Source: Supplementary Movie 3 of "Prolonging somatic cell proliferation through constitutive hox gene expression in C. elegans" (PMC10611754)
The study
The authors change the level of the hox transcription factor LIN-39 in chosen somatic cells of C. elegans larvae and follow cell division and fate. Pn.p cells are a row of epidermal cells; six of them, P3.p to P8.p, are the vulval precursor cells (VPCs). In wild type, three VPCs are induced and form the vulva, and uninduced cells fuse with the hyp7 syncytium.

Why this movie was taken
To follow Pn.p cells and their descendants in one living zhIs167[egl-17p>lin-39::gfp] larva, which carries extra lin-39 driven by the egl-17 promoter. Such larvae were filmed from late L1 to early L4 in a microfluidic device at 20 °C, with a z-stack every 15 min. Top: VPC>mCherry, a nuclear marker of Pn.p cells and their descendants until they fuse with hyp7. Middle: LIN-39::GFP, the transgene protein. Bottom: merge (GFP green, mCherry magenta). The clock runs 00:00 to 36:00 (h:min). No scale bar. The lines also carry a myo-2::mCherry co-injection marker. The very bright shape at right in the first frame is not identified.

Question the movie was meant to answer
When do the marked cells divide, and what becomes of them and their descendants?

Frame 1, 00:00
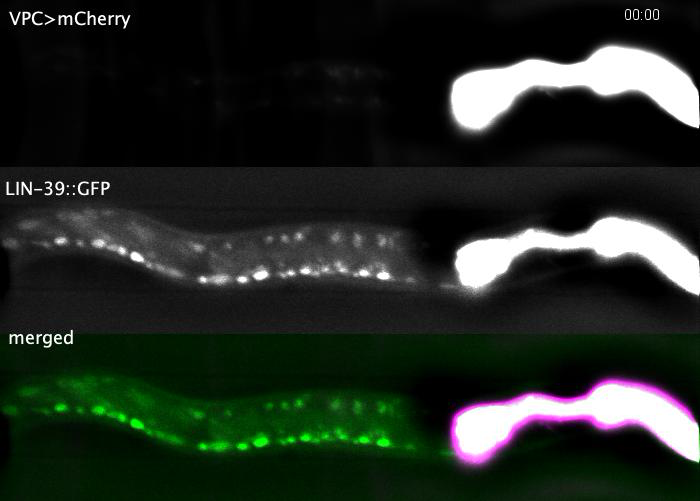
The system is the ventral epidermis of a late L1 larva, where P3.p to P8.p lie in a row as vulval precursor cells. From other work, LIN-39 keeps these cells from fusing with hyp7 in early larval life, and they normally stay undivided until L3. An EGF signal from the gonadal anchor cell and Notch signalling between neighbours then induce P5.p, P6.p and P7.p, which go through three rounds of division to make the 22 vulval cells. Uninduced VPCs usually divide once, and their daughters fuse; P3.p often fuses without dividing. Extra LIN-39 tests whether the level of this factor also helps set when the cells divide and what they become.

At the start, LIN-39::GFP is already concentrated in a string of nuclei along the ventral side. There are more of them than six VPCs could supply, so the string probably includes ventral cord neurons and other Pn.p cells. The fainter dorsal spots could be other nuclei or gut granules. VPC>mCherry is not yet detectable in this row, so I can't assign Pn.p identities, or judge division or fusion. The saturated two-bulbed shape is probably the pharynx, lit by myo-2::mCherry, which would place the head at that end.

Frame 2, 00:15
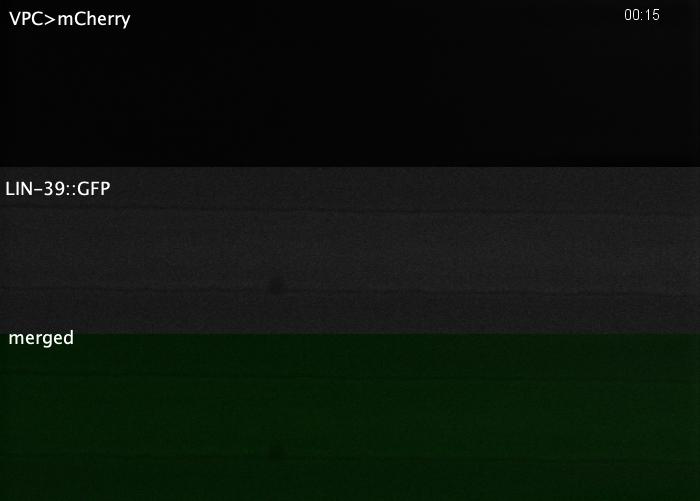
The larva has moved out of view, so this time point says nothing about its Pn.p cells. The LIN-39::GFP nuclei, the diffuse glow of the body and the saturated head structure have all vanished together within 15 minutes. Loss of LIN-39 or fusion with hyp7 would not erase the whole animal, whereas locomotion would. Most likely the larva was awake and crawled or was carried along the channel between z-stacks, as expected outside the quiescent period that precedes each moult. A shift of the field along the channel can't be excluded, because the faint channel walls run lengthwise and would look the same after such a shift.

The bright two-bulbed shape left with the body, so it probably belongs to the animal rather than the device, which fits the pharynx reading without proving it. The missing signal should not be counted as a division, a fusion or a drop in transgene expression.

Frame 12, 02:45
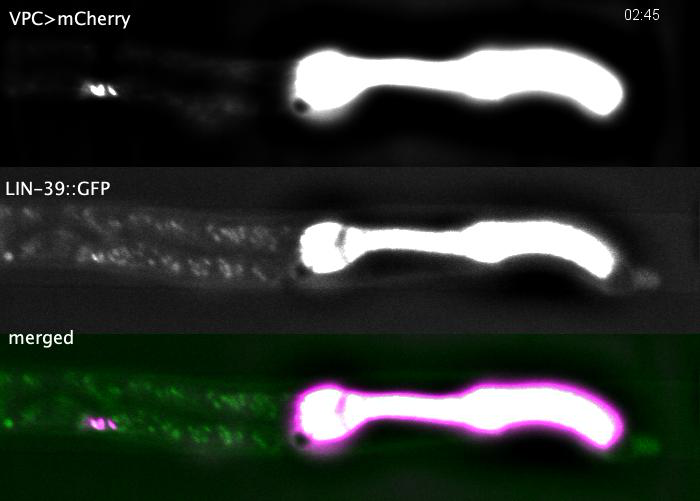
The larva is still active, and after two and a half hours of only faint, scattered glimpses its front half is back in view. The bright structure now shows a rounded terminal bulb, a narrow isthmus and a wider anterior bulb, so it is almost certainly the pharynx, lit by myo-2::mCherry. It saturates the GFP channel too, so signal there says nothing about LIN-39.

The string of LIN-39::GFP nuclei that lined the ventral side behind the head at 00:00 is gone, although that stretch of trunk is in view. Only two rows of specks along the gut remain, probably autofluorescent granules, with one rounder spot at the edge of view that could be a LIN-39-containing nucleus. The egl-17-driven protein has probably fallen in those ventral nuclei, many of them perhaps cord neurons, but because the larva left the field I can't exclude a different individual or focal depth.

A close group of spots is now very bright for VPC>mCherry where nothing comparable was visible before. They could be daughters of an anterior Pn.p cell, but neighbouring cells or granules are also possible. Without a traceable parent, I can't call this a division, and fusion can't be judged.

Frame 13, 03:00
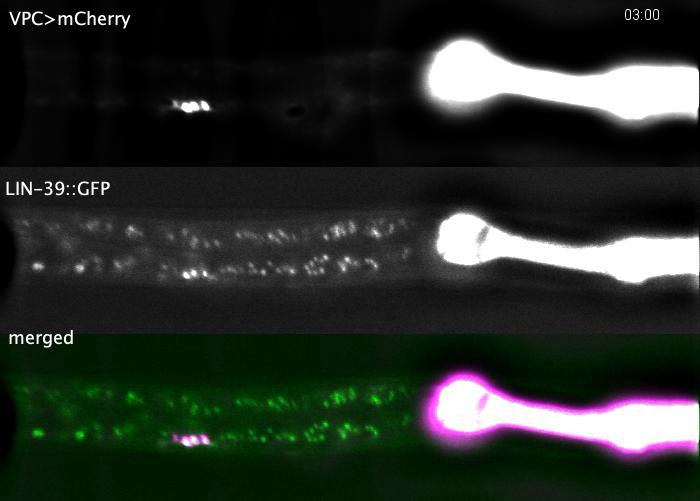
The larva has moved headfirst and straightened, bringing more of its trunk into view, so this interval shows behaviour rather than a cell-cycle step. The gap between the pharynx and the mCherry cluster has grown by about a fifth, while the terminal bulb and anterior bulb keep their spacing. The trunk has probably lengthened as body-wall muscle relaxed.

The cluster now resolves into three or four tightly packed spots that are also bright for GFP. That is not evidence of division, since a change in tilt or focus could separate spots already there. Its irregular, crowded spots weaken my earlier suggestion of Pn.p daughter nuclei. A coelomocyte filled with fluorescent vesicles is another guess.

Farther back, the ventral side carries two rounder GFP spots, the nearer probably the one glimpsed at 02:45. They could be LIN-39::GFP nuclei, but without clear VPC>mCherry I can't call them Pn.p cells or infer fusion.

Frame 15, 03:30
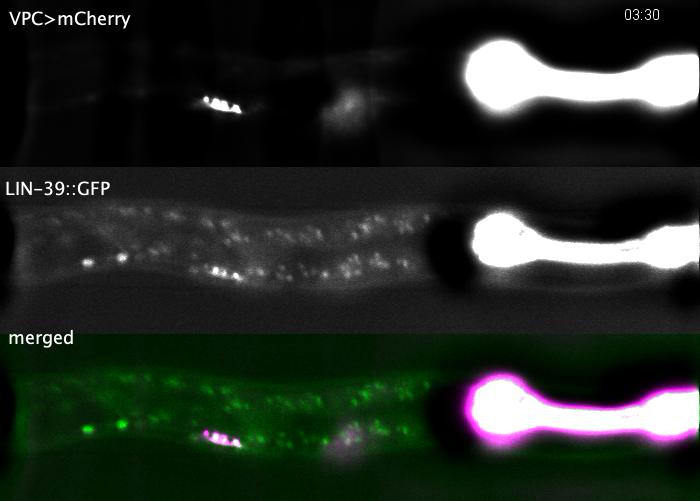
The larva is still awake and moving, and no Pn.p cell visibly divides in this half hour. The trunk first drew up behind the head; the head then advanced while the trunk stayed nearly in place. Local muscle contraction and relaxation probably explain this.

The two rounder LIN-39::GFP spots on the ventral side kept their number and order while the granules around them faded and blurred, which favours nuclei over gut granules. Their spacing shrank by about a fifth, probably because the ventral side is now bent inward there, not because the cells migrated. Without VPC>mCherry, they could be Pn.p cells or ventral cord neurons.

The cluster bright in both channels blurred, then resolved again into about four spots, so it gives no sign of division. A diffuse mCherry patch appeared farther forward, but it changed shape and slipped relative to the body. It is therefore unlikely to be a Pn.p nucleus, and could be gut contents or something out of focus. Fusion still can't be judged.

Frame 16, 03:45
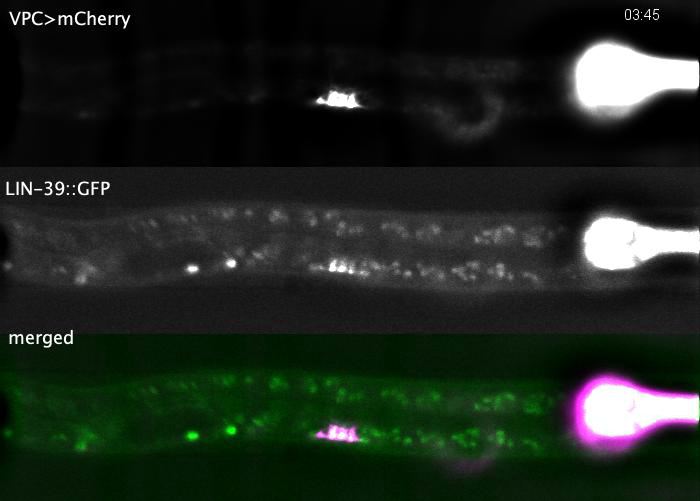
The larva has crawled headfirst again, and no marked cell visibly divides. The terminal bulb, the mCherry-bright cluster and both round LIN-39::GFP nuclei all advanced by similar amounts. The pair kept its order and moved slightly apart as the ventral bend beside it eased, supporting my earlier view that posture, not migration, changed the spacing.

Just behind and dorsal to the pair, a smooth oval now interrupts the gut granules. It is possibly the gonad primordium, which would place these nuclei near mid-body, where the VPCs lie. The rear nucleus may coincide with a faint mCherry trace in both frames, making it a tentative Pn.p candidate, though bleed-through or ventral cord signal could explain this.

The cluster remains a crowded group of several spots, without a traceable division. The diffuse mCherry patch travelled with the body this time and became a crescent, so I now favour an out-of-focus source over gut contents. Fusion remains unresolved.

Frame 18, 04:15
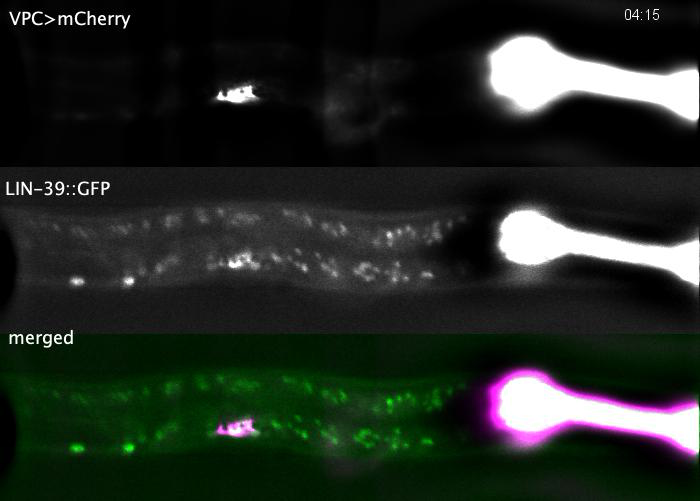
The larva has now reversed, still awake and moving, and no marked cell visibly divides. The head drew back first while the trunk barely moved. The trunk then slid tailward further than the head, re-extending the front of the body. Body-wall muscle contracting and relaxing in sequence would produce this.

The two round LIN-39::GFP nuclei remain two, and their spacing grew by about a third as the ventral bend beside them flattened, so posture still explains it better than migration. They now sit right against the ventral edge, where both Pn.p cells and ventral cord neurons lie. Faint VPC>mCherry traces lie near both, making both tentative Pn.p candidates, although bleed-through remains possible.

The mCherry-bright cluster, by contrast, lies inward of that edge, level with the gut granules. This further weakens my early idea of Pn.p daughters and fits an internal cell such as a coelomocyte, still a guess. Fusion cannot be judged.

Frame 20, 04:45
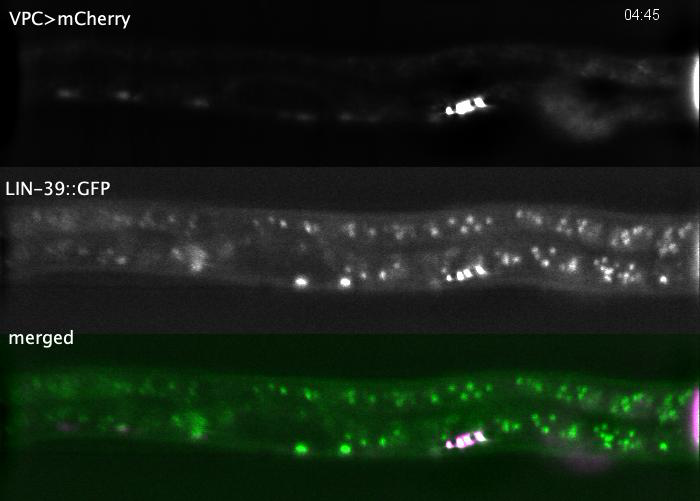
The Pn.p row now becomes traceable: seven weak VPC>mCherry spots line the ventral side of mid-body, the foremost close behind the bright cluster. They are probably Pn.p nuclei, still marked and so not fused with hyp7. Their appearance need not mean the promoter has just switched on, since the larva crawled well headfirst and brought more trunk into view and focus.

The bright LIN-39::GFP pair coincides with the fourth and fifth spots from the rear. The three behind lack comparably bright, isolated GFP, so bleed-through cannot explain the row and the pair are now stronger Pn.p candidates. Transgene LIN-39 appears uneven among these cells, perhaps because the egl-17 promoter differs between them, though focal depth could contribute. The gonad primordium, if the granule-free oval is that, lies dorsal to the gap within the row, where VPCs would be expected.

The front member of the pair and the spot just ahead of it sit unusually close, about half the spacing of other neighbours. They could be sisters from a division before the row came into view, as early duplication of a Pn.p cell would give, but I saw no parent and can't yet number the cells. Within this interval no nucleus visibly splits.

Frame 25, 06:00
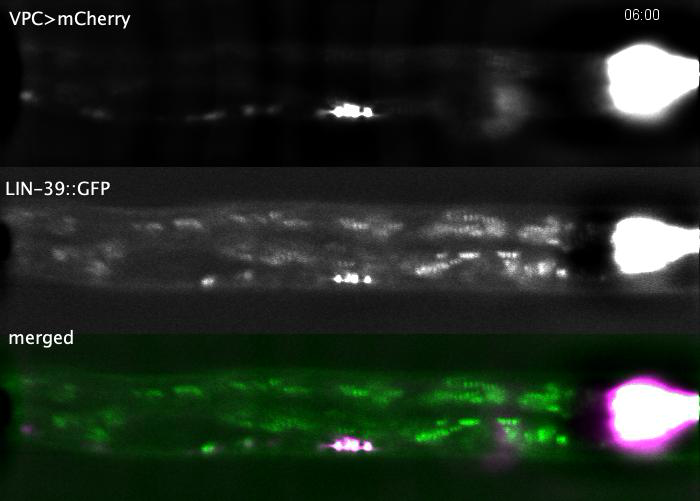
The Pn.p row shows no nucleus splitting as the larva moves back and forth, ending further tailward than it began. Seven VPC>mCherry spots keep their order to 05:45, three behind the gonad-like oval and the rest beneath or ahead of it; by 06:00 the rearmost has slid out of view. The marked cells therefore probably remain unfused. The two just ahead of the brightest LIN-39::GFP nucleus still sit closer together than any other neighbours, so extra LIN-39 may have caused a division before the row could be seen; their origin is not recorded here.

The front member of the LIN-39::GFP pair has faded: nearly equal to its partner until 05:30, it fell to about two thirds by 05:45 and under half by 06:00. Its VPC>mCherry stayed level with its partner's, so loss of focus is unlikely and the transgene protein is probably falling in that cell. The weak VPC>mCherry spot just ahead of it was already present at 04:45, before the fading, so I don't read the two as daughters born now.

Gut granules now form evenly spaced trains, probably because the larva moved during the z-stack. The mCherry-bright cluster's spot count may be inflated in the same way, weakening my earlier use of it to infer cell type.

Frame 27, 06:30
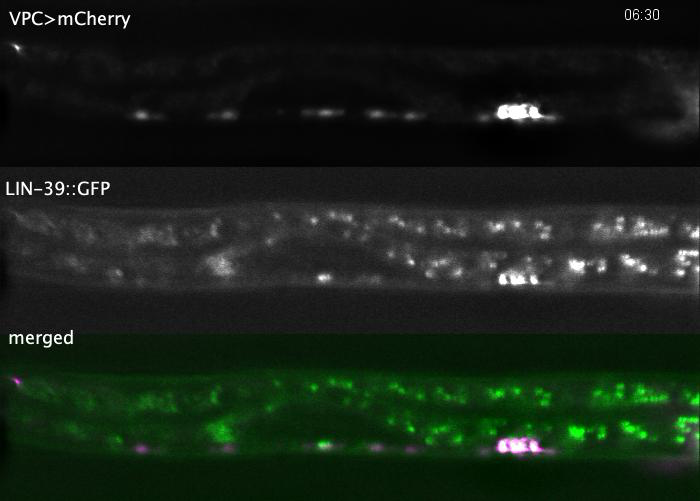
VPC>mCherry still marks six nuclei, so these cells probably have not fused with hyp7, and none divides in view. The front trunk stretched before the larva crawled headfirst, which widened the spacing there. The foremost of the six sits just behind the bright cluster. The rearmost spot, as bright at 05:45 as its neighbour, is missing although its place behind the row is back in view. That cell may have lost the marker by fusing with hyp7, as some Pn.p cells do in early larvae, though a tilt out of the focal range can't be excluded.

The strongest LIN-39::GFP nucleus lies beneath the gonad-like oval, with two marked nuclei now behind it, which makes it a tentative P6.p. In other work, egl-17 reporters become strongest in the cell nearest the anchor cell (PMC6316802), so the transgene may be favouring this cell.

The nucleus ahead of it is now barely visible in GFP, at roughly a quarter of the brightest one, although its mCherry is clearer than before. That weakens focus loss as the explanation and favours genuinely low LIN-39::GFP there. I can't tell reduced transcription from protein turnover.

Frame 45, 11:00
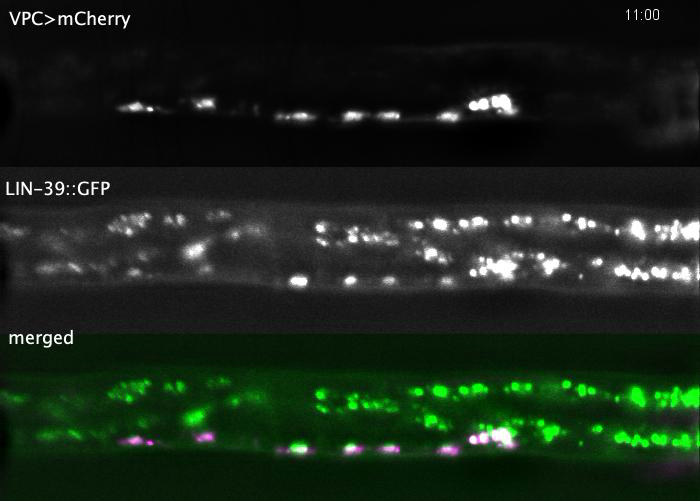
All six Pn.p nuclei in the row now carry clear VPC>mCherry, and none has divided over these four and a half hours. The sixth, just behind the bright cluster, has separated from it, so cluster glow is unlikely to explain it. A seventh marked spot lies on the ventral edge just ahead of the cluster and by 10:15 holds a compact LIN-39::GFP body, so it is probably another Pn.p nucleus. Simple counting therefore can't number the cells, especially if the closely spaced pair ahead of the brightest nucleus are early-born sisters. Retained marker means these cells probably remain unfused.

LIN-39::GFP stayed concentrated in the tentative P6.p until about 08:00, then became clear in the two nuclei ahead by 09:30 to 10:15. It is weaker in the foremost row nucleus and in the two behind. Transgene expression is therefore probably spreading beyond one cell, though gut granules brightened too, so focus or exposure may contribute. The stronger signal ahead than behind doesn't match EGF signalling centred on P6.p alone, so cell identity or the promoter's regulation may be less simple than I suggested.

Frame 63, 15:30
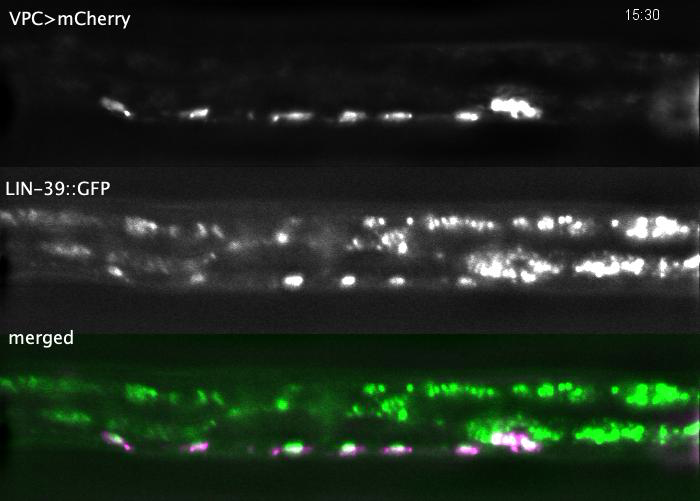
The larva still has an undivided Pn.p row, with no nucleus splitting during this interval. All six nuclei of the row keep their order and VPC>mCherry, which argues against fusion with hyp7. Several mCherry signals are elongated, but each holds a single central LIN-39::GFP spot rather than two daughter nuclei. Spacing widened and shrank repeatedly, as expected from a moving body.

LIN-39::GFP remains strongest in the tentative P6.p and the nucleus ahead, with somewhat less in the next and in the foremost of the row. The rear two have also gained compact signal, the last one clearly by 15:15, so the transgene protein is now present along the whole row at different levels.

The seventh nucleus, on the ventral edge ahead of the bright cluster, recurs whenever the body's tilt uncovers it, for example at 11:45, again with a compact LIN-39::GFP body. It is therefore probably a Pn.p cell too. Seven cells could be P3.p to P8.p with one already duplicated, or a row that includes a neighbour outside the usual six. The brightest cell could then be P6.p or P7.p.

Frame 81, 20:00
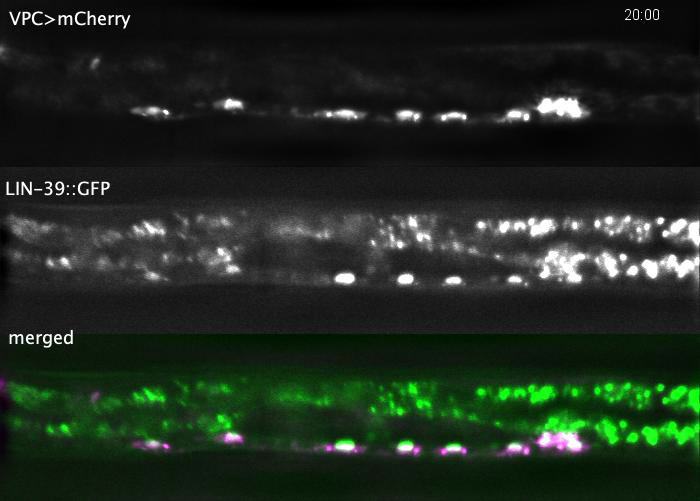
The Pn.p row still holds six undivided cells, and the seventh marked nucleus ahead of the bright cluster shows again at 15:45 with its own compact LIN-39::GFP. Each keeps VPC>mCherry, making fusion with hyp7 unlikely. The middle cells drew together at about 19:15 and were apart again by 20:00, which fits body movement or contraction rather than migration.

LIN-39::GFP is now clear in the foremost row cell, so the four front nuclei of the row all show it distinctly. The third from the rear remains brightest, while the rear two are lower. The transgene is therefore active in more than one VPC, though focus and display saturation blur the ranking.

The granule-free zone above the row now tapers farther toward the head, suggesting that the gonad is elongating. A faint spot of GFP at its centre lies dorsal to the gap between the brightest nucleus and the one ahead, closer to the latter. This modestly favours the cell ahead as P6.p and the brightest as P7.p, unless the two are sister cells sharing that position. Without a visible anchor cell I can't settle it.

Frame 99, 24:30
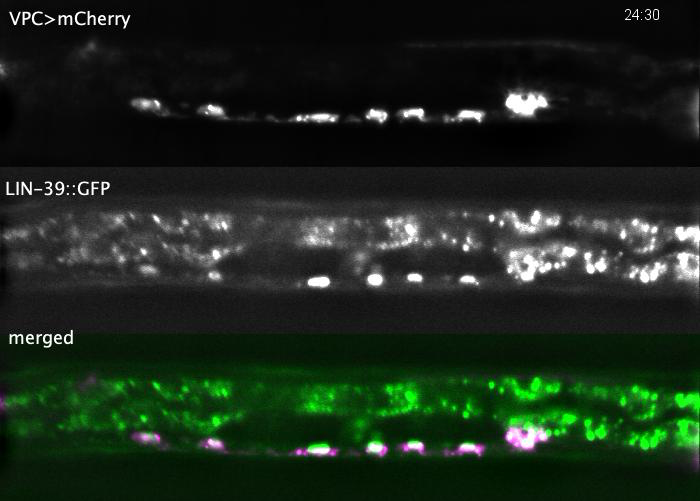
The Pn.p cells are still holding undivided: all six row nuclei keep their order, each with a single LIN-39::GFP body and VPC>mCherry, so none shows division or hyp7 fusion. At 20:30 the larva's tilt cleared the seventh nucleus from the bright cluster: it is evenly spaced ahead of the row, single, and carries both markers, so seven Pn.p-like cells are waiting. From a late L1 start, over 24 hours at 20 °C should normally bring the animal to or past the L3 divisions. The wait may therefore be prolonged, perhaps by sustained LIN-39, but slow growth in the device could do the same.

LIN-39::GFP remains strong in the brightest nucleus and present in the three ahead; the two behind stay weaker. A faint GFP patch now separates two long granule-free zones, probably the gonad arms extending either way, so it probably belongs to the central somatic gonad. It sits over the gap ahead of the brightest nucleus and reaches down toward the nucleus just ahead, where the anchor cell would be expected. This favours that cell as P6.p and the brightest as P7.p. An early duplication would also fit, with the two central cells, or the close pair ahead, being sisters, so the numbering stays open.

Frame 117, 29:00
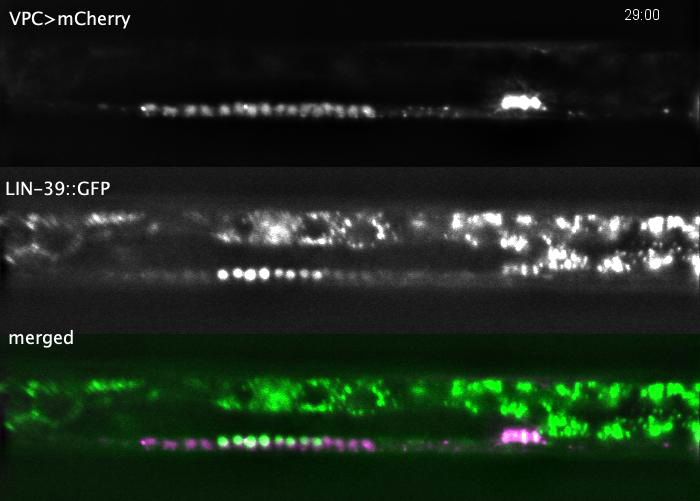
The Pn.p cells have ended their long wait and divided almost together. All row nuclei were single at 26:30; by 26:45 the brightest LIN-39::GFP nucleus had become a pair, by 27:00 the cell ahead and one behind had split, and by 27:15 all six had, giving twelve daughters. From 28:00 to 28:45 the middle four lineages divided again, giving about sixteen closely packed VPC>mCherry nuclei that persist at 29:00.

The daughters of the foremost and rearmost row cells lost VPC>mCherry between 27:45 and 28:00. They probably fused with hyp7 after one division, as uninduced VPCs do. The seventh nucleus, ahead of them, had already lost the marker by 27:45 without a visible split, as P3.p often does. Four lineages continuing, rather than three, means an extra cell adopted vulval-like divisions. It could be an over-induced VPC or one of two sisters from an early duplication.

LIN-39::GFP differs by lineage: four very bright nuclei, four intermediate, the rest weak, so sisters probably keep their mother's promoter state or inherited protein. A cluster of faintly GFP-positive gonad nuclei lies above the border of the two brightest lineages, nearer the one ahead. P6.p is therefore probably one of these two, or both if they are sisters, and I can't decide between them.

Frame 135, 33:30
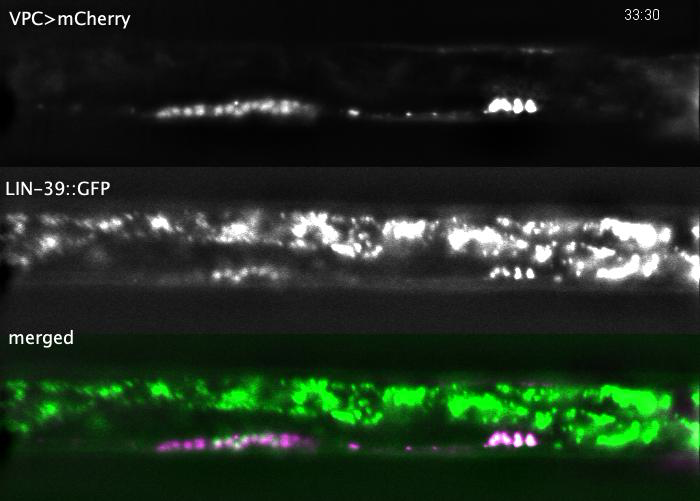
The vulval descendants have moved from proliferation into morphogenesis. From 29:30 the central LIN-39::GFP nuclei began a third round of division: the rearmost bright one was replaced by two smaller, dimmer nuclei, and by 29:45 the single file had become a staggered, two-level group. Without shifting relative to the cluster ahead, the VPC>mCherry row has drawn in from both ends by about 30%, while the gap to that cluster widened. This argues for convergence toward the centre, not body shortening. The central nuclei now rise dorsally in an arch, as expected when vulval cells detach from the ventral cuticle and begin to invaginate.

LIN-39::GFP declined through and after this round and now marks about seven or eight small, staggered spots, while gut signal brightened, so a general loss of GFP signal is unlikely. Division probably shared out the inherited protein, with turnover contributing. In other work, egl-17 also switches off in P6.p descendants during L4. Overlap prevents a nuclear count.

All four lineages seem to keep VPC>mCherry, so most remain unfused. The arch peaks near the border between the two central lineages, leaving my P6.p assignment open.

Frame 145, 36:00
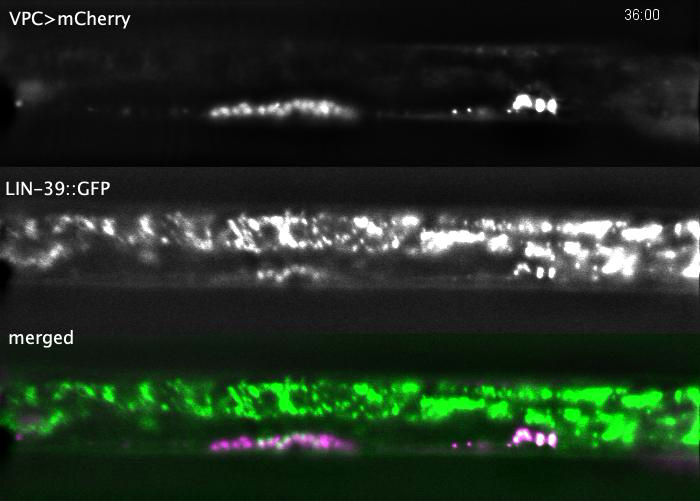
The vulval descendants are staying together and shaping the tissue, with no clear sign of another division round. The central nuclei still arch dorsally. The remaining LIN-39::GFP nuclei now trace that arch more clearly, consistent with early invagination, probably as the inner vulval cells constrict apically and rise from the cuticle. The VPC>mCherry row shortened by less than a tenth, but the gap to the cluster ahead shrank similarly, so body contraction could explain this without further convergence.

The larva contracted strongly at 34:15, then barely moved from 34:45 onward. That could be quiescence around the L3 moult, though a brief pause is possible.

LIN-39::GFP remains weak and confined to the middle of the row, while VPC>mCherry persists along its whole length, so most descendants probably remain unfused. The movie therefore ends with a late, nearly synchronous burst of division and probably four continuing lineages. Final cell fates, exact numbers and P6.p identity remain unresolved.

